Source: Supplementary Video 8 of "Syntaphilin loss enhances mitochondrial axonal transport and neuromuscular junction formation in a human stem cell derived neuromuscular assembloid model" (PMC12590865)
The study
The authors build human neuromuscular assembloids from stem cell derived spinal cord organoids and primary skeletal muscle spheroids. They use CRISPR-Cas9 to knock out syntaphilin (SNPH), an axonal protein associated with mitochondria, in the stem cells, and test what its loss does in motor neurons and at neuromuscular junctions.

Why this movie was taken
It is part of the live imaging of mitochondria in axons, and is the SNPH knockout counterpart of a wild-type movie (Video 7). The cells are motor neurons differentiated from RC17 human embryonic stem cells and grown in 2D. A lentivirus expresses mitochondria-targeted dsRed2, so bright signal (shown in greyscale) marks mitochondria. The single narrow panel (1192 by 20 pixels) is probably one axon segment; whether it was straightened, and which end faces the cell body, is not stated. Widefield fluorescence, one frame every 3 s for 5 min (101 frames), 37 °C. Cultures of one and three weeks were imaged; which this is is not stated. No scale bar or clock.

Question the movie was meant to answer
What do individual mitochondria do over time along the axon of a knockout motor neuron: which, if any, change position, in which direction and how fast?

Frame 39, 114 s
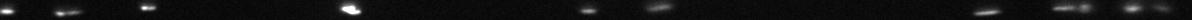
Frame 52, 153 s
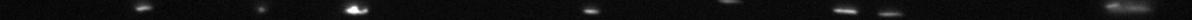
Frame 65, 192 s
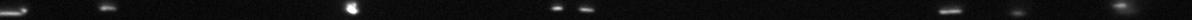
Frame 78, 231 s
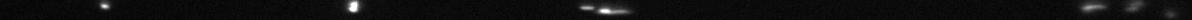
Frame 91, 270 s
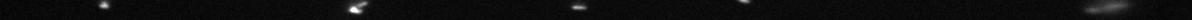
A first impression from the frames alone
Two mitochondria heading for the crowded end both stop as the same long mitochondrion meets them head-on. Seen: a small dot runs toward the crowded end at 180-186 s, reaches the long entering mitochondrion at 192 s, and is in the same place at 195 s. The rod parked for two minutes begins the same journey after 180 s and takes a large step by 192 s. It slows at 195 s, just ahead of the long body. After the crossing it sits slightly back, turns from rod to compact dot, and stays at this new site until about 300 s. The long body continues without a visible stop. So the rod did not leave the segment; it relocated by about two rod lengths and re-parked. Inference: a large cargo driven by the opposite motor may stall smaller oncoming ones by crowding a narrow axon, by brief tethering, or by occupying the tracks. If general, traffic itself could create stationary mitochondria without syntaphilin. Against this, two small bodies cross near 156 s without obvious stalling, and coincidence in one axon is possible.

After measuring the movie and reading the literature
Oncoming mitochondrion did not clearly stall its neighbours
In one human motor neuron axon lacking syntaphilin, a small mitochondrion paused for one frame and a rod-shaped one re-parked as a long mitochondrion passed the other way, but both had slowed before contact, and three of five head-on meetings counted in two movies caused no stop.

What could not be tested comes first: whether meetings cause stops needs many axons, faster frames and randomised crossing times. Here there are two movies, one axon per genotype.

The event is there, but weaker than described. In this syntaphilin-null axon a long mitochondrion enters at 192 s while a small dot and a rod travel towards it. The dot is at 24 px at both 192 and 195 s as the long body slides past: one frame interval. By 198 s it is gone, with a trace of light at the left edge that fits departure in its original direction. It had also slowed at 186-189 s, before the long body was in view.

The rod does relocate, from ~144 to ~105 px, and stays. Its steps shrink from 17 to 8 to 6 px while the long body is still 68 and then 13 px away. Braking began before contact; the final arrest, with a push-back of a few pixels, coincides with it. Near-constant intensity suggests that it folded or turned (inference).

Five head-on meetings of moving bodies could be followed: 2 of 5 included a stop. Away from the long body, pauses filled 11 of 33 intervals in two hand-linked tracks, and two or more in five would then be expected about half the time. That test is weak: pauses cluster, and the second body paused in 0 of 10 intervals before it reversed. Both stops involved the same long body. The stall reading is therefore not supported, but not excluded for the rod.

I also checked the opposite effect, dragging. At 228-240 s the long body meets a small mitochondrion, appears longer and brighter, and a similar small body then lies about 100 px farther on. In the wild type one parked body moved 16.5 px after a passage, beyond all 46 control windows, and came back. But 5 of 6 parked bodies with controls did not exceed theirs, and a striking shift near 700 px may be an identity swap. Dragging is a lead only; a role for syntaphilin is untested.

The paper reports percentage moving and speed, and Fig. 2C shows kymographs with unremarked crossings. Its macro shows a straightened trace with outward set as left to right. The nearest known result is pausing near stationary mitochondria in zebrafish axons; head-on reversal is known in COS-7 cells and jamming in a model. What remains new is one timed pair of stops, best read as coincidence.

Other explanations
A. Head-on steric or tether stall (first reader), about 15%. For: timing of the final stop, push-back. Against: deceleration from 189 s, the dot's prompt departure, 3 of 5 meetings without a stop.
B. Contact drags neighbours in the mover's direction, about 15%; can coexist with the best explanation. For: the long body reaches a small mitochondrion at x~602-608 (228-231 s), appears as one 53-54 px object (28.8k and 25.4k units, against ~40 px and 21-24k before), and a similar small body lies at x=704 at 240 s. Wild-type parked body at ~155 px shifts +16.5 px after the passage, beyond all 46 control windows of the same body, and is back near 157-161 px after about 20-30 s. Against: of 6 parked bodies with a control distribution only that 1 exceeded it; the other 5 did not (fractions of control windows at least as large 0.23-0.89; windows overlap). A seventh (wild type ~1098 px) had no control and shifted 0.3 px. The ~847 px body peaks at 863 px and shortens, but its averaged shift is 3.4 px. The ~700 px body (to 739 px, then back) gave no estimate: it wandered by tens of pixels earlier, and while merged the two bodies are of similar size and brightness, so they may have swapped identity.
C. A fixed docking spot at x~105, about 15%. For: the rod stays there. Against: no marker; no other body shown to stop there.
D. Transient fusion of rod and long body, about 10%. Total intensities nearly unchanged; one colour cannot show exchange.
E. Image artefact, <5%. Parked bodies at 352 and 585 px shift under 1 px.

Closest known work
Nearest opened: PMC6579510 (passages read). In zebrafish axons moving mitochondria pause or slow more near stationary ones, and also pause on free stretches. Same: mitochondria as local obstacles. Differs: stationary neighbours, syntaphilin intact. Left as new here: only one timed pair of stops beside an oncoming long mitochondrion in a knockout axon.
PMC10645962 (passages read): COS-7 cargo reverses after a head-on collision; cargo pairs and hitchhiking. Differs: not axons, not identified as mitochondria.
PMC13131547 (passages read): 2026 agent-based preprint; opposed mitochondria jam in an axon, elongated rigid ones less. Differs: simulation.
PMC6823667 (passages read): review; stalled cargo and mitochondria can impede other cargo.
PMC4705540 (passages read): in fly axons stationary and passing mitochondria fuse and divide; relevant to pick-up and drop-off.

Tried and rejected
Complete fusion of the dot with the long body: no matching gain. Duplicate frames: none found. Drift in the knockout: parked bodies at 352 and 585 px stable; wild-type parked bodies drift left slowly. General dragging of parked bodies: 1 of 6 exceeded controls, so my first, broader statement of three wild-type shifts was narrowed. Splitting the merged wild-type bodies at a higher threshold did not settle identity. A full randomisation of crossing times was not run: five followable meetings, hand-linked. The first 45 s at the crowded end and the cluster at 352 px were left out because identities cannot be followed.

